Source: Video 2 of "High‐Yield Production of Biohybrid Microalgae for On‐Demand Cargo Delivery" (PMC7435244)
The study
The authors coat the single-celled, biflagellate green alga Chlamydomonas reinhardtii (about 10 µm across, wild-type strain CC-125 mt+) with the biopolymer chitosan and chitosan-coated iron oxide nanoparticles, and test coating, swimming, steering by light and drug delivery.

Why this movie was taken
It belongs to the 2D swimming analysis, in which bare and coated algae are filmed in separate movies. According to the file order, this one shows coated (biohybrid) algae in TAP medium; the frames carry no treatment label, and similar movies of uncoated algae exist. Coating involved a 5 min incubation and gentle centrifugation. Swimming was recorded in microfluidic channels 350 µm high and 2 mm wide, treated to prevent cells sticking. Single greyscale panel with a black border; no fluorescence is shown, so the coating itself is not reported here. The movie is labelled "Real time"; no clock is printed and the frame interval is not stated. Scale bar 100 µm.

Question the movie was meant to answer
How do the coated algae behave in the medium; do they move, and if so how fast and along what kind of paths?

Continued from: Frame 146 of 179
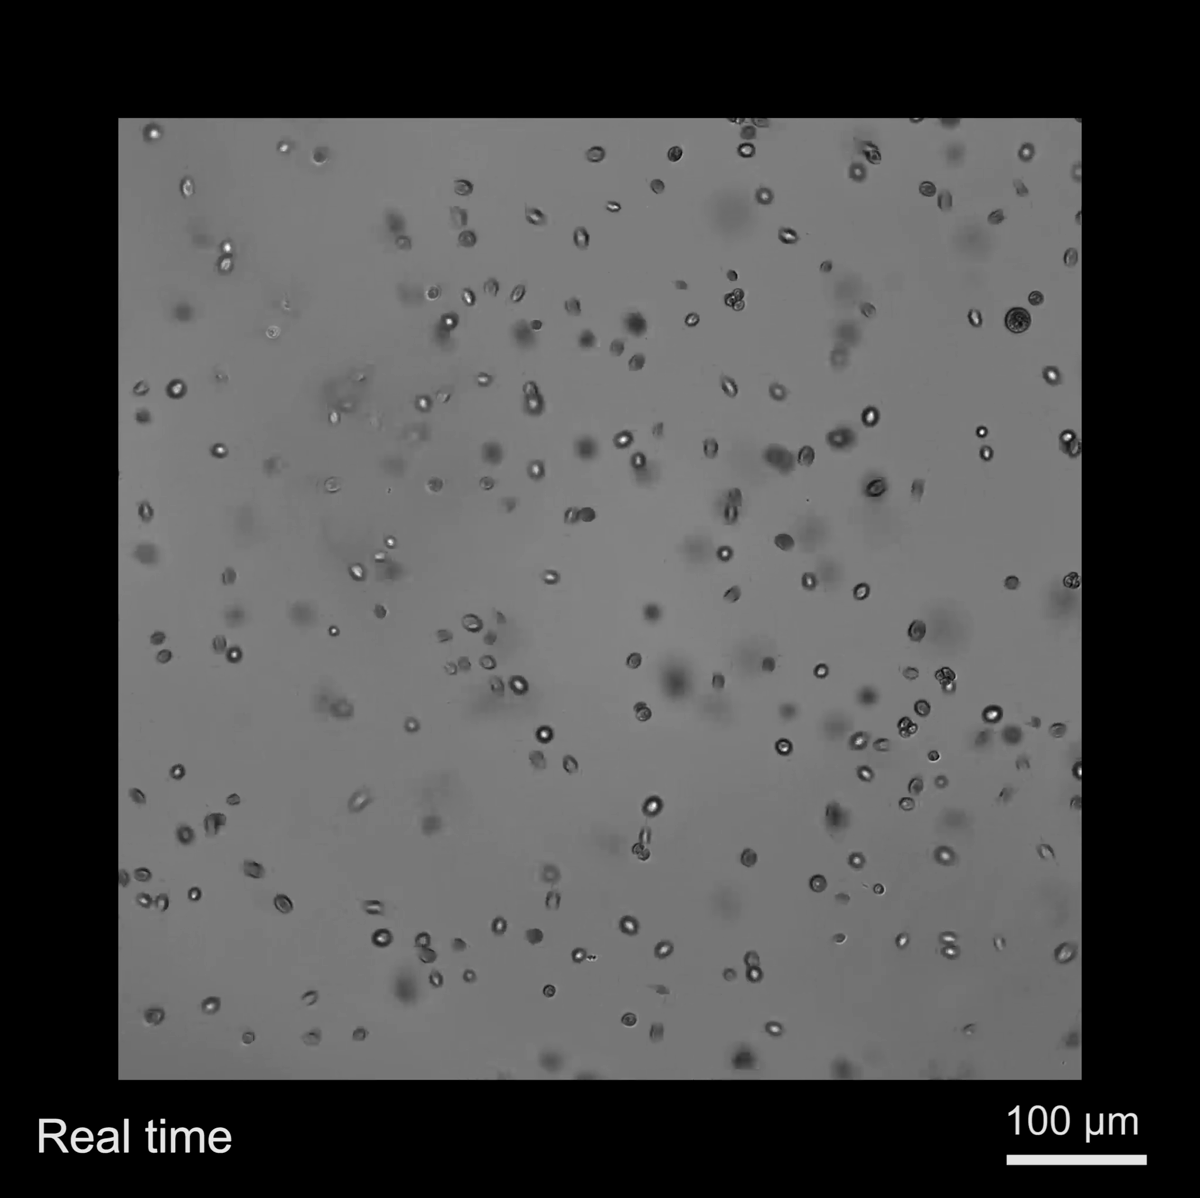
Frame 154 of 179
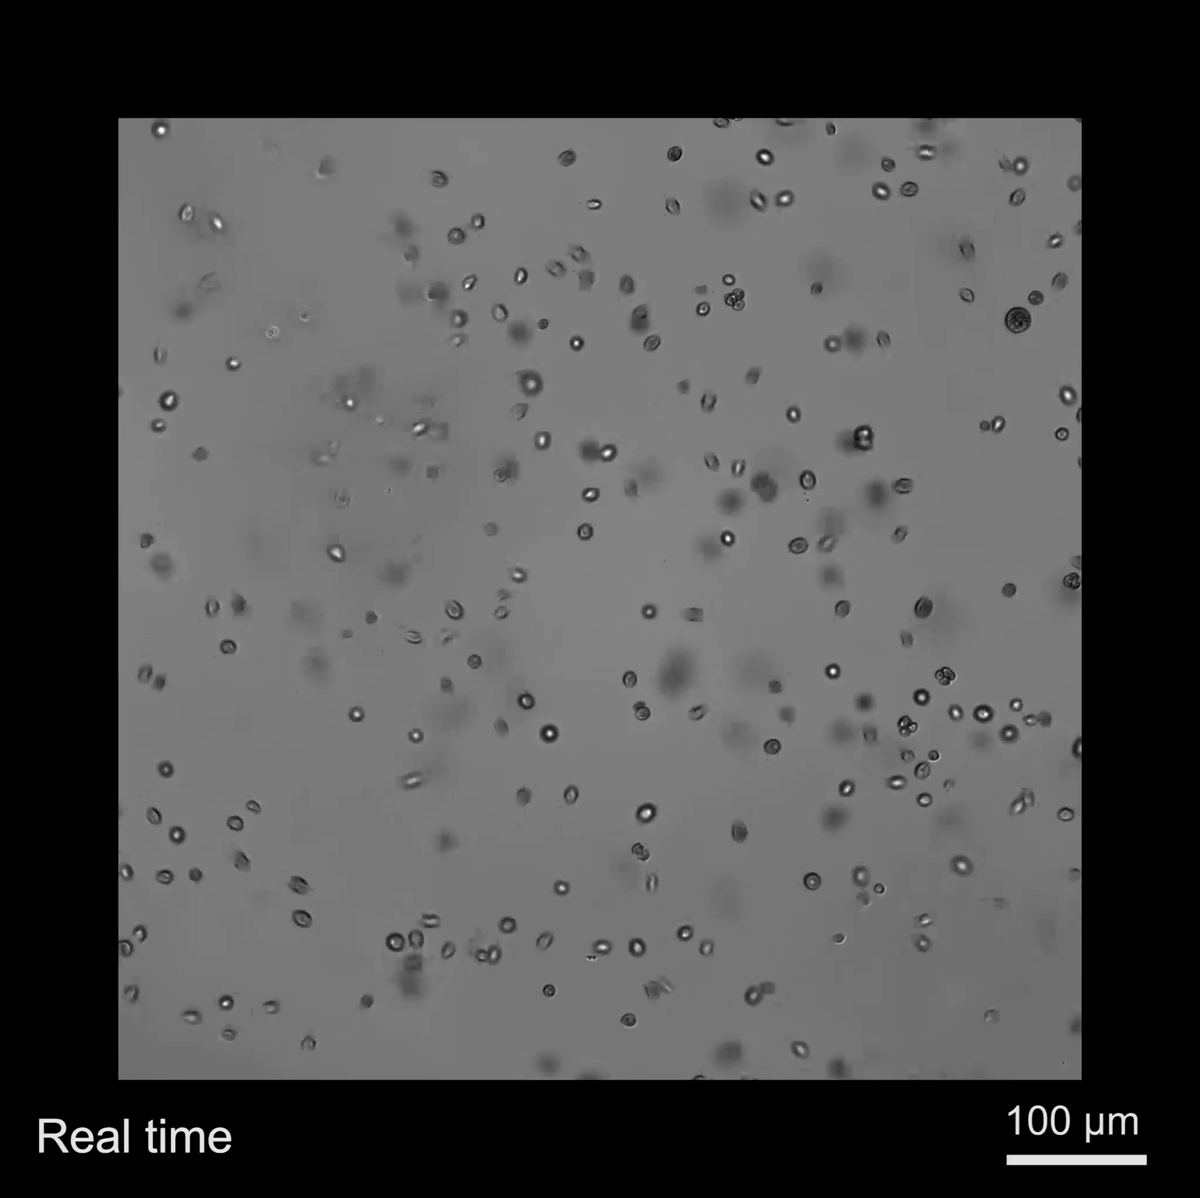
Flagellar pull settles the meeting left open near the centre: the two swimmers, about 11 µm apart, each travel roughly 30 µm the same way and diverge to about 20 µm. Two touching cells beside them, of similar sharpness, swing round each other and open steadily from about 11 to 27 µm. The crowd left of centre has also loosened, most of its members now 20 µm or more apart, so it was crossing traffic rather than a chitosan-bound clump. The bright cell swims clear of its group of four and was not captured.

Just above, one cell appears to reverse: it turns small and round, then lengthens on a new axis and swims off at about 8 µm per move, probably tilting through depth as it turns. A neighbour holds a straight path for about 33 µm.

Right of centre, two bright, similarly sharp swimmers close from about 28 µm to near-complete overlap, with a blurred cell behind them, probably at another depth. Their matching sharpness makes this a fair test of whether chitosan holds them. The groups and large cell stay put.

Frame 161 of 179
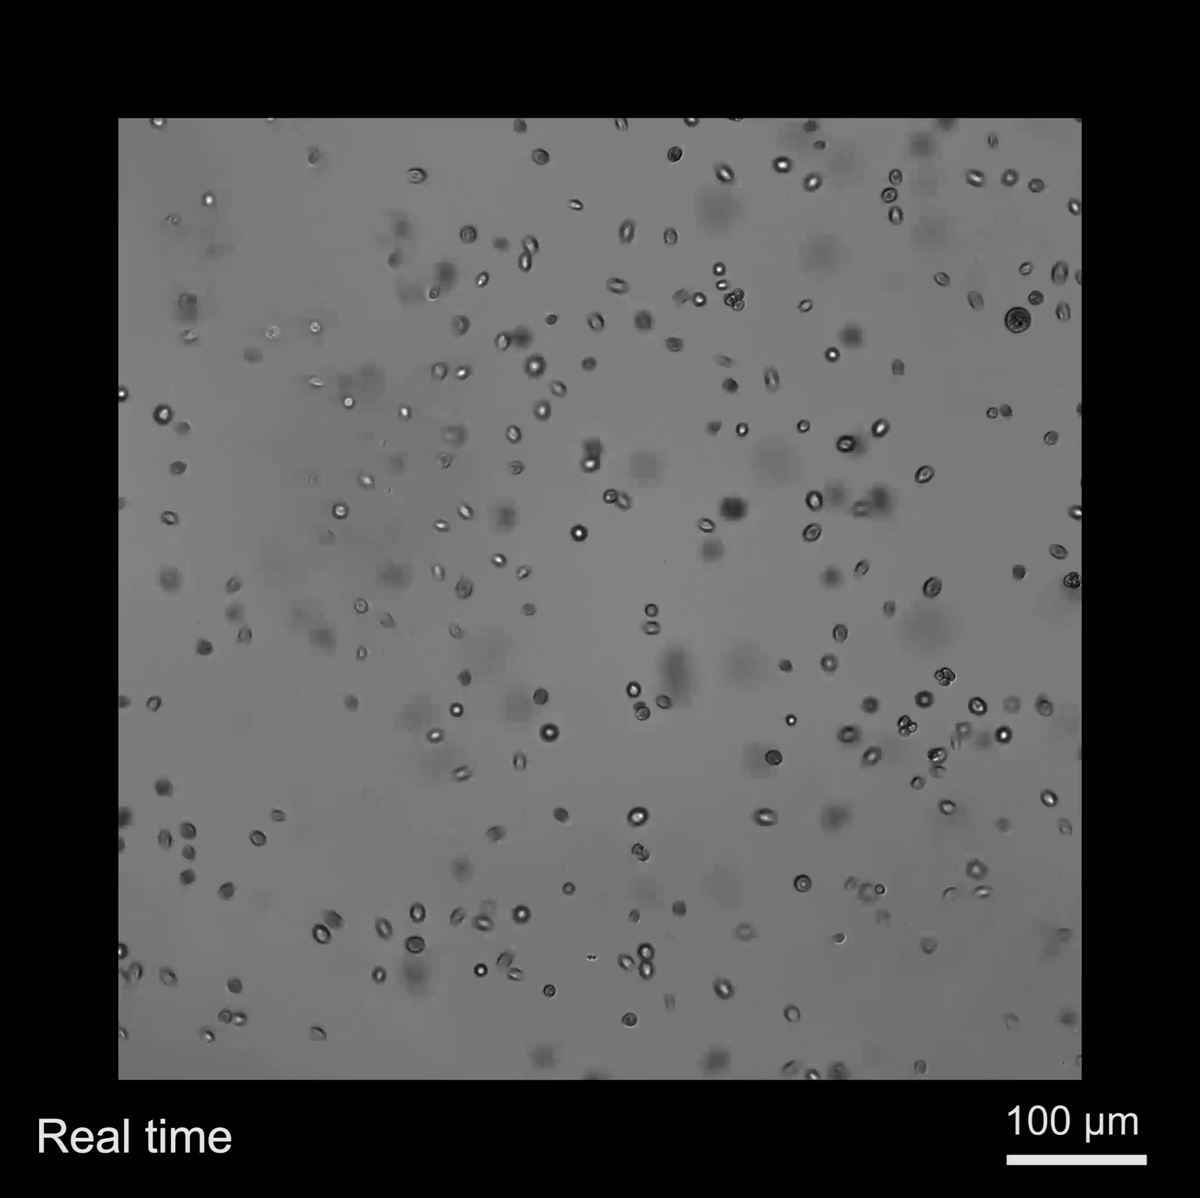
Flagellar pull again separates cells that had met. The two bright swimmers overlapping right of centre, both fairly sharp, open steadily to about 27 µm while the blurred cell stays behind, so any chitosan contact between them did not hold.

Above centre, a swimmer makes a hooked turn. It slows in the image as it becomes round and bright, then lengthens and heads back roughly the way it came. It probably tilted through the channel's depth as it turned, so the flat track would understate its speed and path length.

Two neighbours near the centre advance about 25 µm side by side, keeping about 20 µm apart, so travelling in step does not require contact. New meetings remain open: one pair closes from about 30 to 10 µm, a swimmer reaches a nearly stationary round cell, and three sharp cells gather lower down. The groups of four and the large cell stay put.

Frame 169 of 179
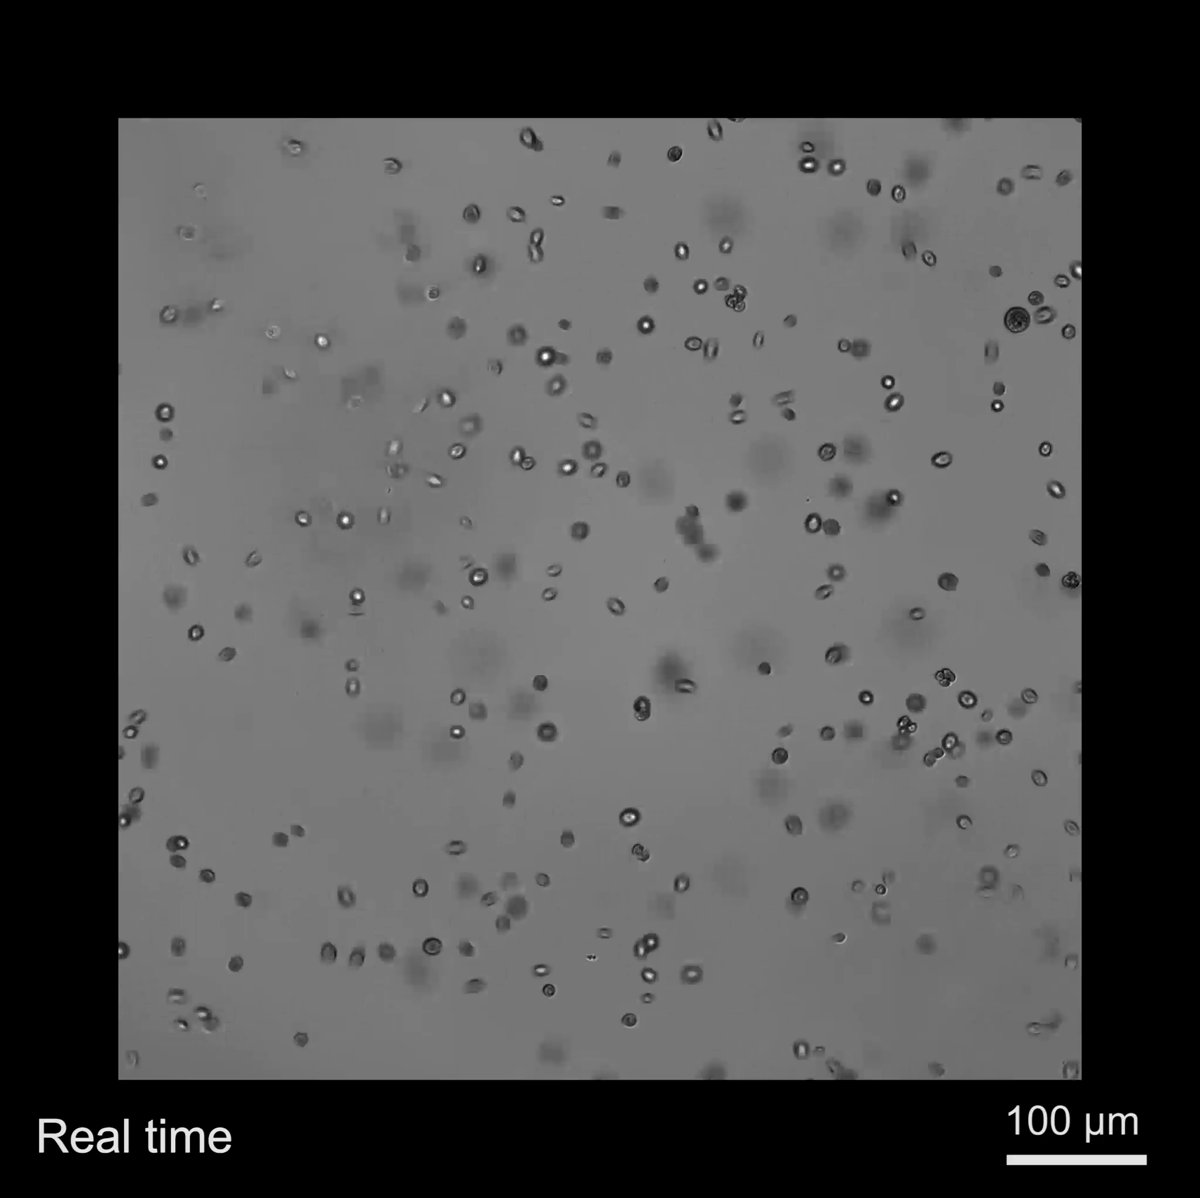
Flagellar pull again separates cells that had met. A close pair near the centre opens at each visible move from about 13 to 36 µm, one cell covering roughly 30 µm. Just above and left, two touching cells travel 16-21 µm the same way but widen from about 9 to 18 µm, so their shared heading came from nearly parallel paths, with no lasting chitosan link.

Right of centre, two cells close from about 24 to 10 µm and slide round each other. One blurs as they pass, probably leaving the other's depth, so this tests stickiness weakly. Nearby, an oval cell turns round and bright and almost stops in the image, probably tilting end-on, while another swimmer closes on it.

The swimmer meeting a nearly stationary round cell still overlaps it, and a line of blurred cells near the centre cannot be judged for adhesion. A swimmer also reaches the large cell's edge. Below the lower group of four, passing swimmers push a small, still round cell aside by 3-4 µm; it lies in place without propulsion of its own and is not firmly glued down. The groups of four and the large cell stay put.

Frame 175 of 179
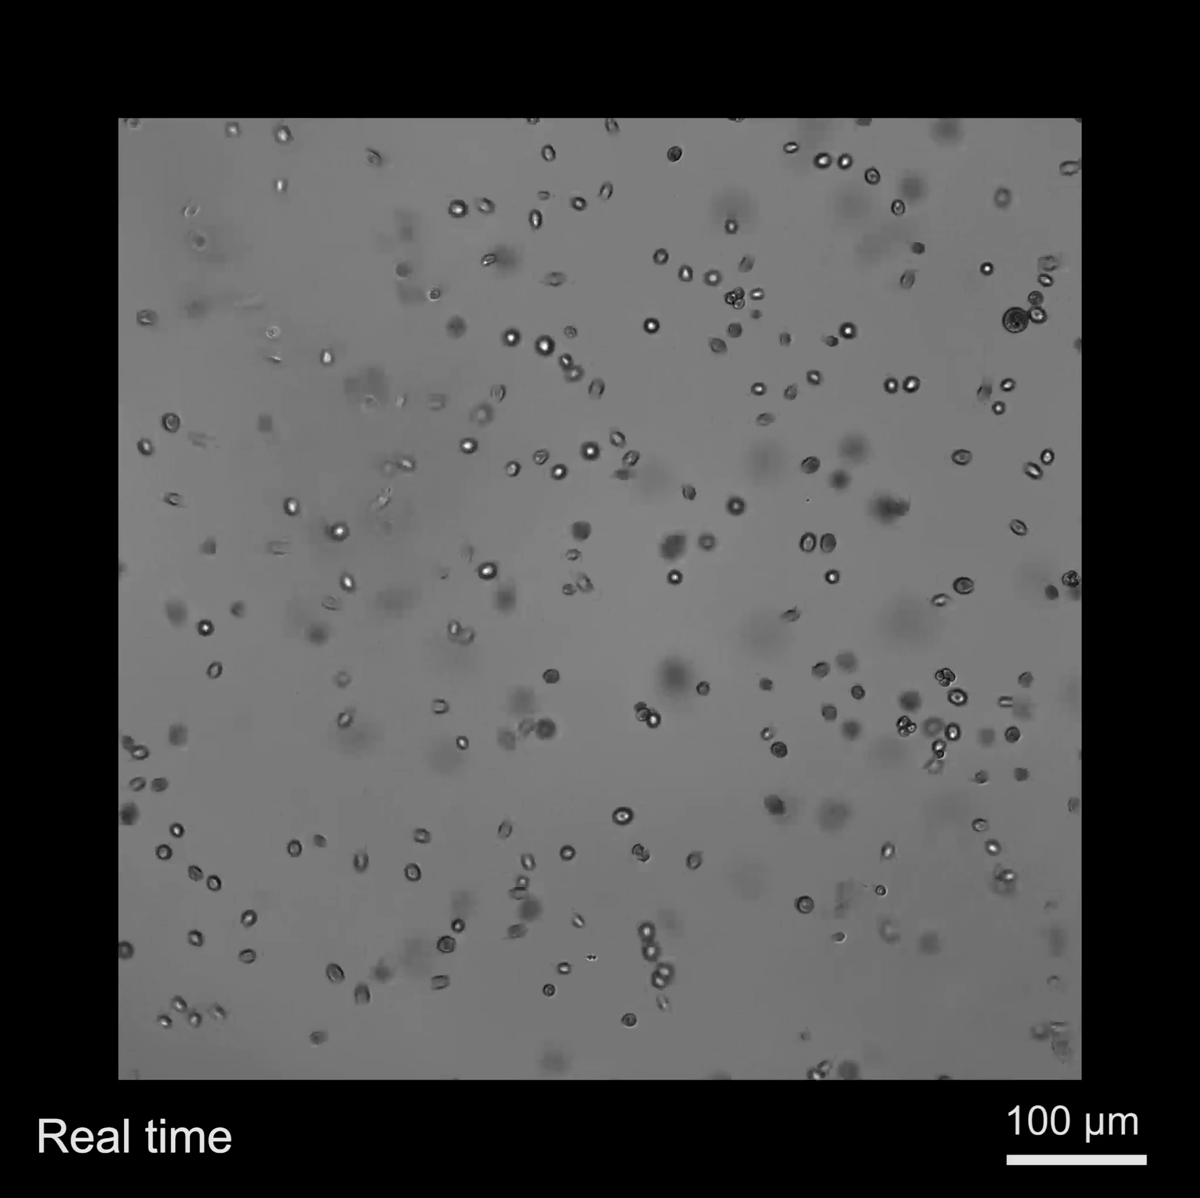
Flagellar pull breaks up several contacts, but two close pairs right of centre stay together and are now the adhesion candidates. In one, a cell greyer at the last note sharpens until both look alike; they probably share a depth and advance about 12 µm side by side, 13-14 µm apart. In the other, one bright cell barely shifts while its partner swings round it through about 70°, keeping about 15 µm. A flexible chitosan link or close passing could explain either, and similar pairs here have later separated.

Elsewhere contacts open: one touching pair near the centre widens from about 8 to 21 µm, and a swimmer draws off a slow round cell from about 11 to 19 µm. The blurred line that could not be judged has also spread apart, so it was not a fixed clump.

A swimmer covers nearly 30 µm to meet another, with the outcome open. Another remains at the large cell's edge, so capture is undecided. The groups of four and the large cell stay put.

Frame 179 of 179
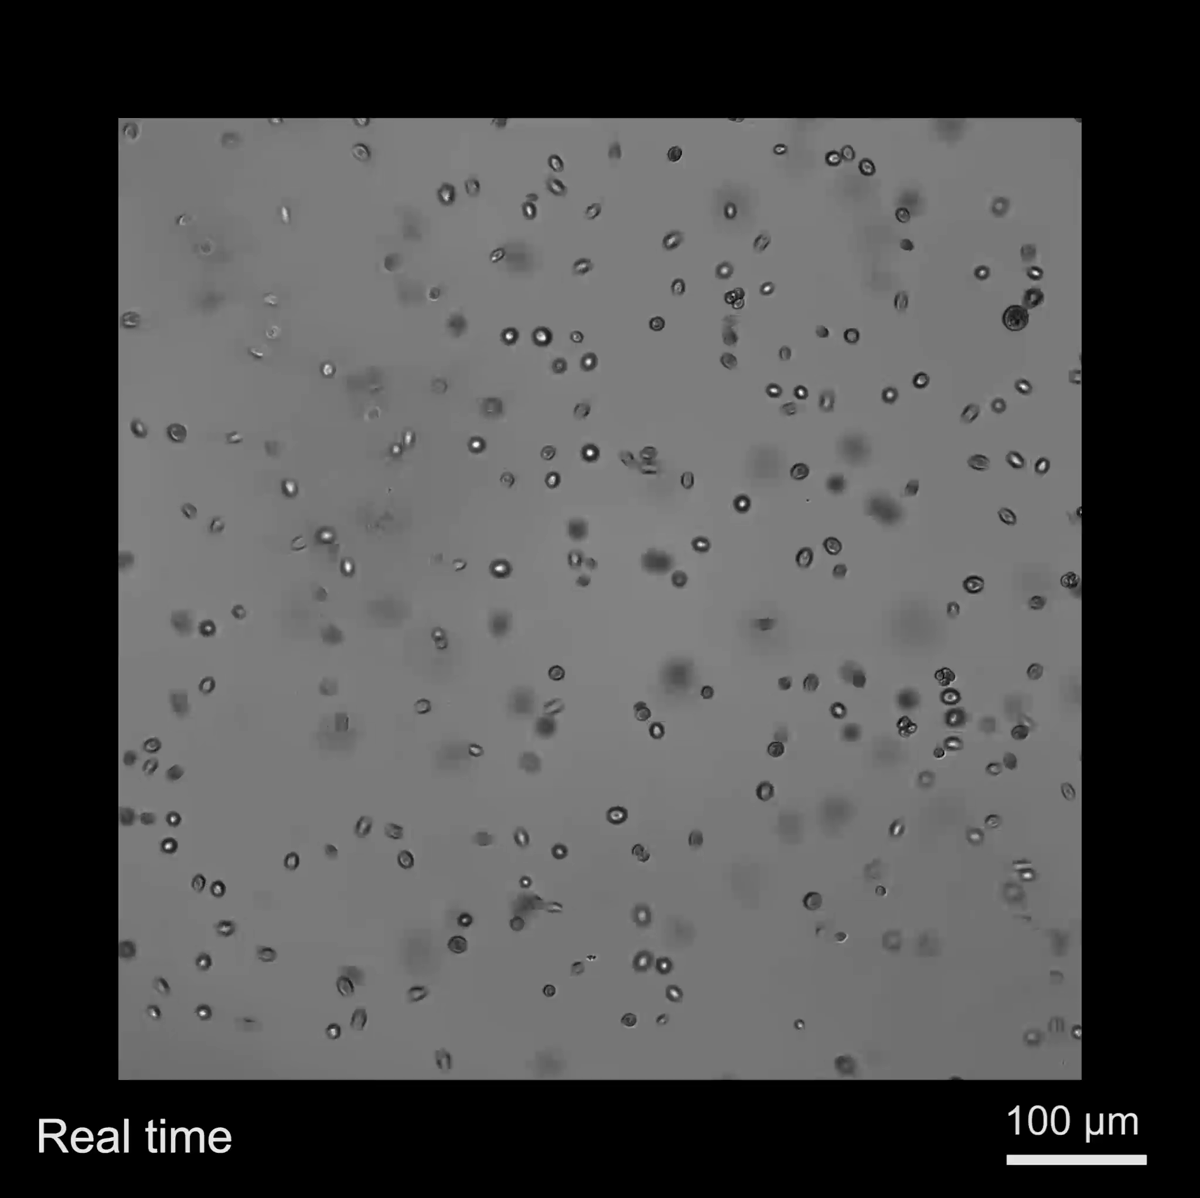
Flagellar pull now separates both remaining adhesion candidates. The side-by-side pair right of centre opens from about 14 to 22 µm, and the pair in which one cell circled the other from about 15 to 25 µm, each gap widening at every visible move. Two touching cells lower down part faster, from about 14 to 33 µm. The swimmer that took so long to cross a nearly stationary round cell also leaves, about 16 µm beyond it. Any chitosan bonds there were absent or too weak to hold. The swimmer at the large cell squeezes along its edge and overlaps the small round cell beside it, so it is not fixed in place, but the movie ends before it clearly leaves. The large cell shifts by 1-2 µm as it passes, while the groups of four hold their places.

Steady swimmers cover about 19-20 µm in three visible moves, since frames 176 and 177 repeat one image.

These coated algae keep both propulsion and steering, and show no general clumping. Their paths are straight to curved, with occasional sharp turns and no common heading. How far the coat slows them cannot be read from this movie alone, without the frame interval and uncoated controls.

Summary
Chlamydomonas normally pulls itself forward with two anterior flagella, rolling as it goes. The beat is not resolved here, but from frame 68 neighbours travel in different directions past stationary cells, so they propel themselves. The title card names them as biohybrid (coated) algae. Frames 62-179 carry no clock, and every third frame repeats an image, so pace is given per visible move. Cells on straight stretches typically advance 3-5 µm per move; about a tenth exceed 6 µm, and the fastest reach 8-9 µm. Some curve or turn about 90° without slowing (98, 146). Others turn round in outline, nearly stop and leave on a new heading (154, 161), probably tilting through the channel's depth.

Cells meet constantly. Several pairs looked linked (92, 122-128, 175) but later opened, the last by frame 179, and a crowd seen from 134 had loosened by 154. The groups of four and some single round cells keep their places but are not rigidly fixed: swimmers turn one group by 30-40° (134-140), push a small round cell 3-4 µm (161-169) and shift the large cell, probably a mother cell, by 1-2 µm (179).

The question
The movie answers this partly. It shows clearly that the coated algae move: many swim as individuals from frame 68 to the end. Their paths range from nearly straight (79, 154) to curved (88, 98), with occasional sharp turns or reversals (154, 161) and almost no common heading. Most contacts end in separation (146, 154, 179), so any chitosan causes no general clumping, although cells crossing at different depths test stickiness weakly.

Speed is not settled. The frame interval is missing and motion through the depth is lost. If the file plays at 30 frames per second, which is a guess, the typical cell makes about 70-80 µm/s and the fastest tenth over 120 µm/s, against 100-200 µm/s reported for uncoated cells [PMC3973360]. In the authors' bare-algae movies, which share the scale bar and repeat pattern, straight swimmers typically advance about 5-6 µm per move, or about 5 µm after two centrifugations, against 3.6 µm here. The coated cells may therefore be somewhat slower, but these are single movies with different crowding and focus, so the coat is not shown to be the cause.

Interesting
1. Groups of four stay together (62-179), and one turns as a unit when swimmers brush it (134-140). They could be daughters held inside the mother wall, or cells glued by chitosan. The bare-algae movie contains many similar groups, so chitosan is not needed; Chlamydomonas daughters are known to stay in a shared sporangium until they hatch [PMC5607191]. I favour unhatched daughters, fairly confidently. Test: stain walls and chitosan, add the hatching enzyme, count groups with and without coating, and film for hours.

2. Some single round cells do not swim. Acid shock makes Chlamydomonas shed its flagella [PMC5068960], and chitosan is usually dissolved in acid, so coating could have damaged some cells. But still cells are also common in the bare movies, so settling, division or handling is at least as likely. Confidence in a coating effect is low. Test: stain flagella, include acid-only and centrifuged controls, and watch for regrowth.

3. Some swimmers stall in the image, then reorient (154, 161). Uncoated cells are known to wander in direction when their flagella lose synchrony [PMC3973360], but tilting could produce the same view. I am fairly sure of the turns, not their cause. Test: high-speed flagellar imaging with 3D tracking, coated against uncoated.

